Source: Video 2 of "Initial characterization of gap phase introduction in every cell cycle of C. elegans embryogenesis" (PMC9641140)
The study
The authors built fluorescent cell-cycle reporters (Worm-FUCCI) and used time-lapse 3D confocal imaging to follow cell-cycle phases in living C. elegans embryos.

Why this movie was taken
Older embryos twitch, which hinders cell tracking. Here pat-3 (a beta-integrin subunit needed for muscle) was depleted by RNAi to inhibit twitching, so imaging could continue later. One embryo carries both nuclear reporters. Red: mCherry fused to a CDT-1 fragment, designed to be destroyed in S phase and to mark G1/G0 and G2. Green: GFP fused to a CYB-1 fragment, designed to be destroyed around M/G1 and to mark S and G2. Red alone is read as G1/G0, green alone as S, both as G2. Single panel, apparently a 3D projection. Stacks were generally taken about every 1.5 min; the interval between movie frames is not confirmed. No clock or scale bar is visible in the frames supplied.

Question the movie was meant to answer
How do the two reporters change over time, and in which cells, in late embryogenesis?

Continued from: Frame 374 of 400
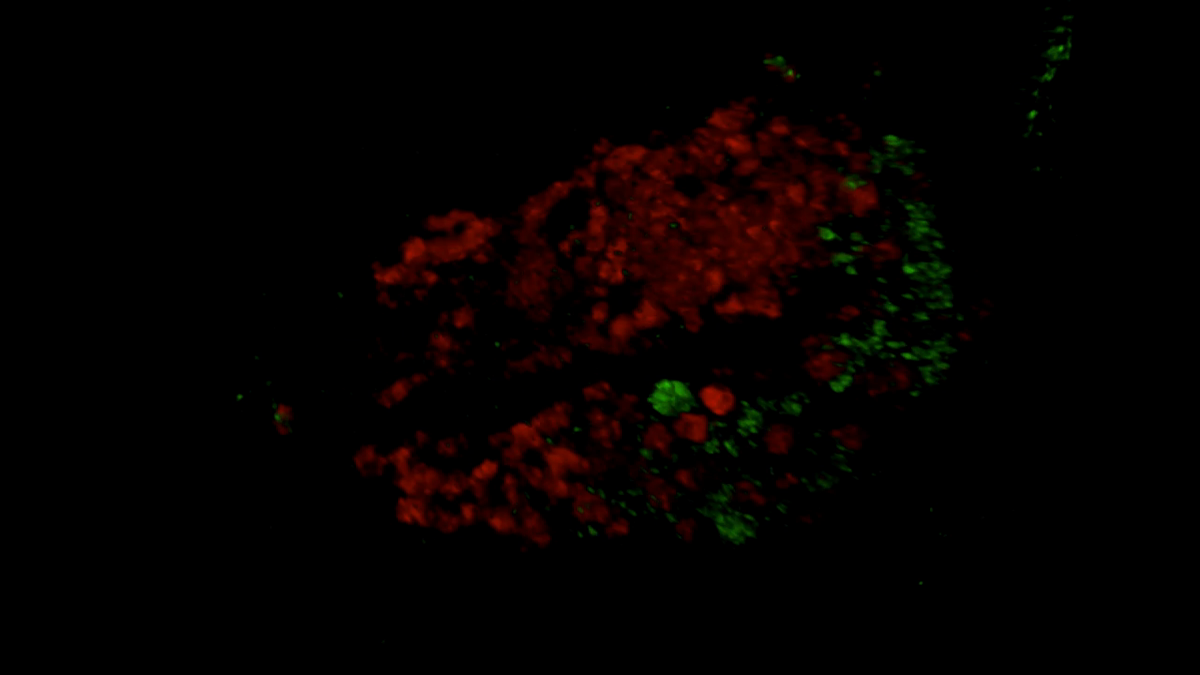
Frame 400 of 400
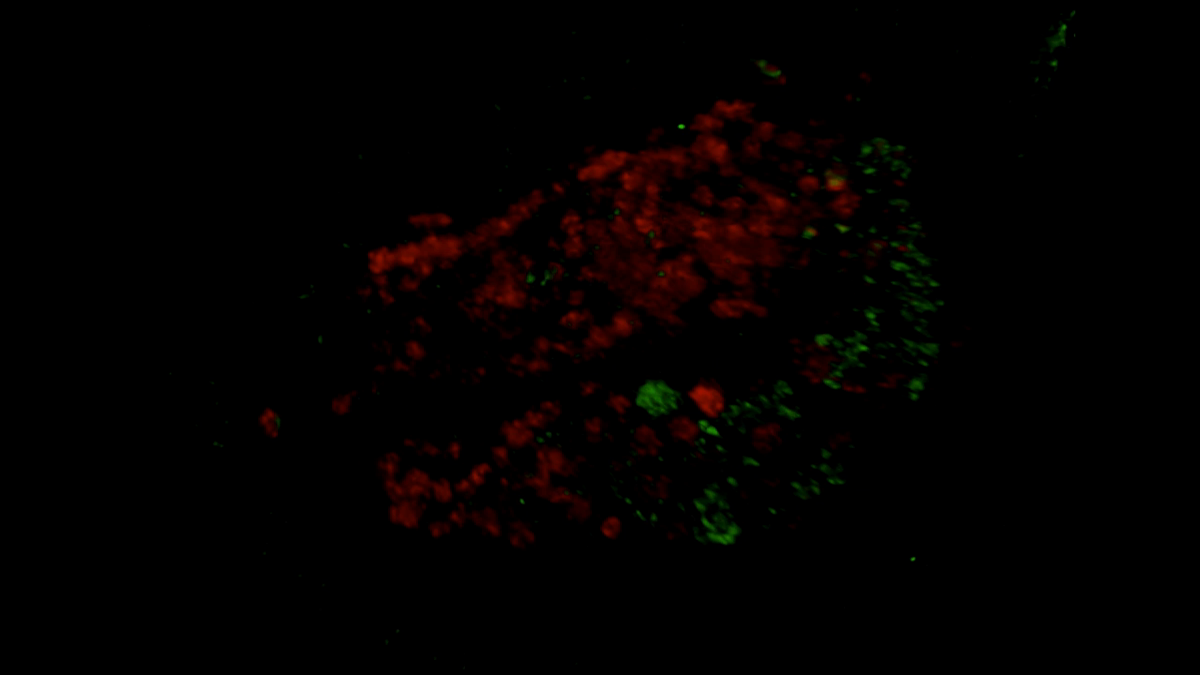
The embryo ends the movie almost entirely in G1/G0, with no nucleus visibly re-entering the cycle. Many head and tail CDT-1 nuclei dim gradually, but the one beside the inner trunk cell stays strong. Uneven detection or falling reporter expression could explain this; without CYB-1 gain, it is not evidence of S phase. The strongly CDT-1-positive head nucleus does not reappear, leaving clearance or deeper movement open.

The inner trunk cell remains a filled CYB-1 disc. The flank cell thins to a grainy, broken rim without producing daughters, so partial reporter loss is possible, but its past fluctuations and nearby granules make that uncertain. Neither cell's identity is resolved.

In the head, a large gap among the outer-flank nuclei closes early, and the foremost nuclei then shift back and forth. This favours intermittent movement, perhaps residual contraction, over steady rearrangement. The tail makes no lasting headward progress, so elongation remains stalled, as expected without PAT-3.

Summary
The reporters read out cell-cycle proteolysis: CDT-1 fragment is destroyed in S phase, CYB-1 fragment around mitotic exit and G1. At frame 1, CYB-1-positive, probably cycling cells fill the head and one flank, while some lineages, probably including dorsal epidermis, are already CDT-1-only. From frames 1 to 61, cells lose CYB-1 asynchronously, probably through APC/C activity as they finish dividing; two head nuclei can be seen to turn diffuse, split in two and then lose the reporter (frames 41 to 53 and 61 to 74). CDT-1 signal rises in the head from about frame 41 and predominates there by frame 61. By frame 95 almost the whole embryo reads as G1/G0, and by frame 146 the tail has lost its last CYB-1 nuclei. Two trunk cells keep CYB-1 for most of the movie; one becomes faint and broken near the end.

Meanwhile, the tail folds under the head, reaching roughly twofold by about frame 95. The tail tip stops advancing by about frame 105 and later draws back slightly, as expected when PAT-3 loss disables muscle. Brief jerks of the head appear near the end. Times are frame numbers because the frame interval is unconfirmed.

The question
The movie answers the question partly. It clearly shows the overall switch: CYB-1-positive cells dominate at frame 1, both states are mixed at frame 61, and CDT-1-only nuclei dominate from frame 95 onward, including frames 129, 239 and 400. Head and flank cells switch first, some tail cells later, and two trunk cells remain exceptions. No cell visibly regained CYB-1.

"In which cells" is answered only by region, because no lineage was traced and projection overlaps nuclei. No convincing double-positive G2 nucleus appeared. The reporters cannot separate permanent exit from quiescence. In the study's other movie the embryo keeps changing position between frames, whereas here nuclei keep their neighbours. That fits reduced twitching, but the other embryo's treatment is unconfirmed, so it does not prove that PAT-3 depletion was the cause.

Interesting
1. Two separated trunk cells retain CYB-1 long after their neighbours lose it (frames 129 to 400). They may be arrested in S or in G2 with undetected CDT-1 reporter. The study's other, moving embryo also shows one or two CYB-1-only nuclei among CDT-1 cells, sometimes a close pair beside the granular gut, so retention is probably not an effect of immobility. Z2 and Z3, which rest in G2 until the larva feeds [PMC8294487], are a reasonable guess, but the wide spacing here counts against it. Lineage tracing, a germline marker such as PGL-1, and DNA measurement would test this.

2. Head cells seem to pass through a dark period between CYB-1 loss and CDT-1 gain (frames 14 to 61). This could reflect slow CDT-1 accumulation or mCherry maturation. I am moderately confident; single-cell tracking with a histone marker and a faster-maturing fluorophore would test it.

3. Granular signal brightens in the trunk and bend while elongation stalls (frames 279 to 329), suggesting that gut maturation continues without body lengthening. Similar granules brighten in the moving embryo, which supports a gut programme independent of movement. I am moderately confident. Imaging reporter-free pat-3 embryos for autofluorescence, and gut-granule-deficient glo-1 mutants, would test it.

